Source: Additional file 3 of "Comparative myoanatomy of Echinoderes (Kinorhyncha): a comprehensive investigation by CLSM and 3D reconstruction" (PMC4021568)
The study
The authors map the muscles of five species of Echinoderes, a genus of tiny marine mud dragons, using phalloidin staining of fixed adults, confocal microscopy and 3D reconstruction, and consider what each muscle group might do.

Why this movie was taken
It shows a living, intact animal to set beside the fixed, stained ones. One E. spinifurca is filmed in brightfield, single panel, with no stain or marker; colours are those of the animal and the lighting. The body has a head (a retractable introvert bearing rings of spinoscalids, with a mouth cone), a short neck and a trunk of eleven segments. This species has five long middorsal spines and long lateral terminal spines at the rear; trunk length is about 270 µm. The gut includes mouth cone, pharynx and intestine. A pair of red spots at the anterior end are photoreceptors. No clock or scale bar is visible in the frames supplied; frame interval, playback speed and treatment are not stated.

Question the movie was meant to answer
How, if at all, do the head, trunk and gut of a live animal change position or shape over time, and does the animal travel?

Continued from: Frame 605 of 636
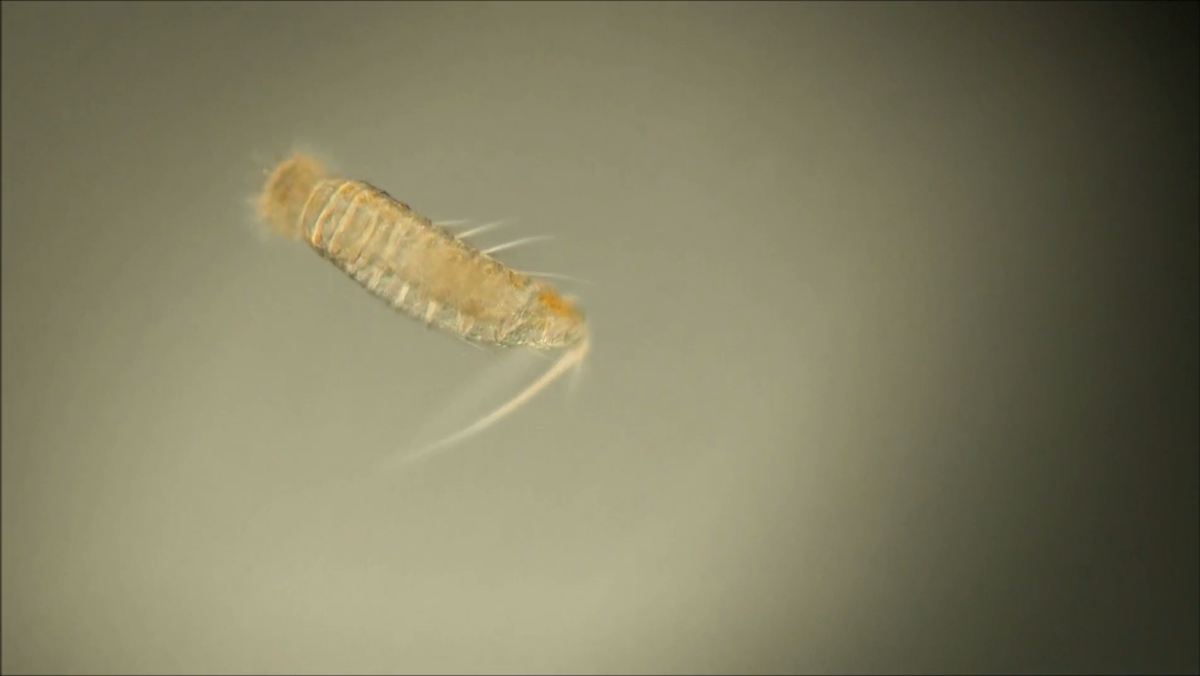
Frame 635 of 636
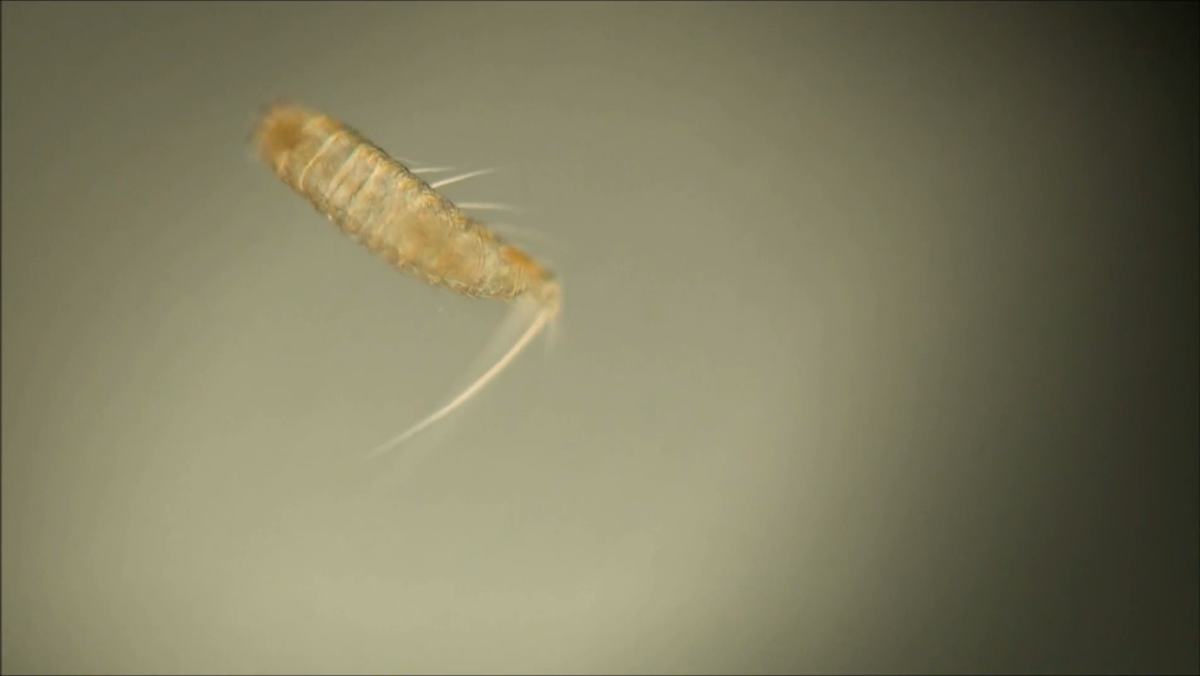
The mud dragon makes one last ventral reach with its head out, then withdraws the head as the trunk straightens. The front trunk curls first while the hind trunk stays fairly straight, so ventral longitudinal muscles probably shorten mainly in front. The curl is briefly held with the photoreceptor well forward in the broad head and the spinoscalids splayed. As the trunk opens, the photoreceptor drops to the trunk's front edge while a short crown still shows, and then only a dense, blunt end remains. Introvert retractors thus again pull deep tissue back first.

Pale lengthwise strands show in the curled front trunk, but cross-bands occur with the head both out and in, so focus depth probably decides which is seen.

The intestinal tract keeps its hind segments. The tail shifts headward and dorsally during the curl, then stops while withdrawal continues; drift remains possible. The film ends with vigorous head and trunk cycles but no demonstrated crawling.

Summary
The mud dragon works as a jointed cuticular tube with an eversible head. Body-fluid pressure probably pushes the introvert out and retractors pull it in, while ventral and dorsal longitudinal muscles bend the trunk; none of these forces or muscles was measured here. As the film fades in, the animal is curled with its head out, and it has drawn the head in by frame 47. It everts while unbending (47–71), then straightens with the head out before withdrawing and curling ventrally (71–99). It next everts while still curled (99–137), an order repeated at 205–229, 383–397 and 485–511. Partial strokes follow (229–303), then bending that differs between front and hind trunk (253–345) and eversion during a dorsal swing (by 345). Blur hides some head positions, notably near 437, but a deep withdrawal is plain near 487, where both photoreceptors lie inside the front trunk. Later cycles combine the same actions in other ways (511–605), and the film ends with the head withdrawn and the trunk nearly straight (635). The spinoscalids splay and close repeatedly with no visible sediment to grip. Frame numbers give order only, since real speed is unknown.

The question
The movie answers this partly. Head movement is clear: the introvert is exposed at 137 and 345 and withdrawn at 635, and the photoreceptor moves with it. Trunk bending is also clear: ventral at 137, dorsally concave at 345, nearly straight at 635. The gut is only partly answered: the probable intestine stays in the hind trunk and bends with it, but no independent movement or shape change is established, and the pharynx and mouth cone were not resolved. The animal changes place and heading without sustained head-first progress. Background marks hold nearly still to about 335, then move by about half a trunk length until 437, so much of the animal's shift in that stretch is field movement. Measured against those marks, the body's centre stays within about two-thirds of a trunk length up to 571. After that it shifts headward with no landmark to judge it by, so crawling is not demonstrated.

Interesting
1. Head and trunk combine freely: eversion occurs in a held ventral curl (99–137, 485–511) and in a dorsal swing (by 345), and withdrawal accompanies both ventral curling (71–99) and unbending (39–45, 137–169). This could mean separate motor control. I am fairly sure of the pattern, less of its cause; timed side-view imaging with muscle calcium reporters, if feasible, would test it.

2. The photoreceptor retreats before the crown closes (71–99, 353–383, 605–635), and advances before it fully opens (345–353). Retractors attached deep in the head could explain this. So could the geometry of inversion: in Echinoderes the brain is anchored beside the first spinoscalid row and moves with the introvert (PMC6454755), and in another kinorhynch the introvert is thought to move passively with internal pressure (PMC5126839). I am moderately confident of the order, given tilt and blur; high-speed tracking, matched to phalloidin-mapped attachments and followed by cutting single retractors, would test the cause.

3. The front trunk curls while the hind trunk holds, opens or stays fairly straight (253–265, 303–345, 353–383), suggesting segment-level control. I am moderately confident, because roll can mimic bending. Two-angle filming with joint angles measured per segment would test it; adding sediment would show whether these bends, with scalid grip, produce travel.

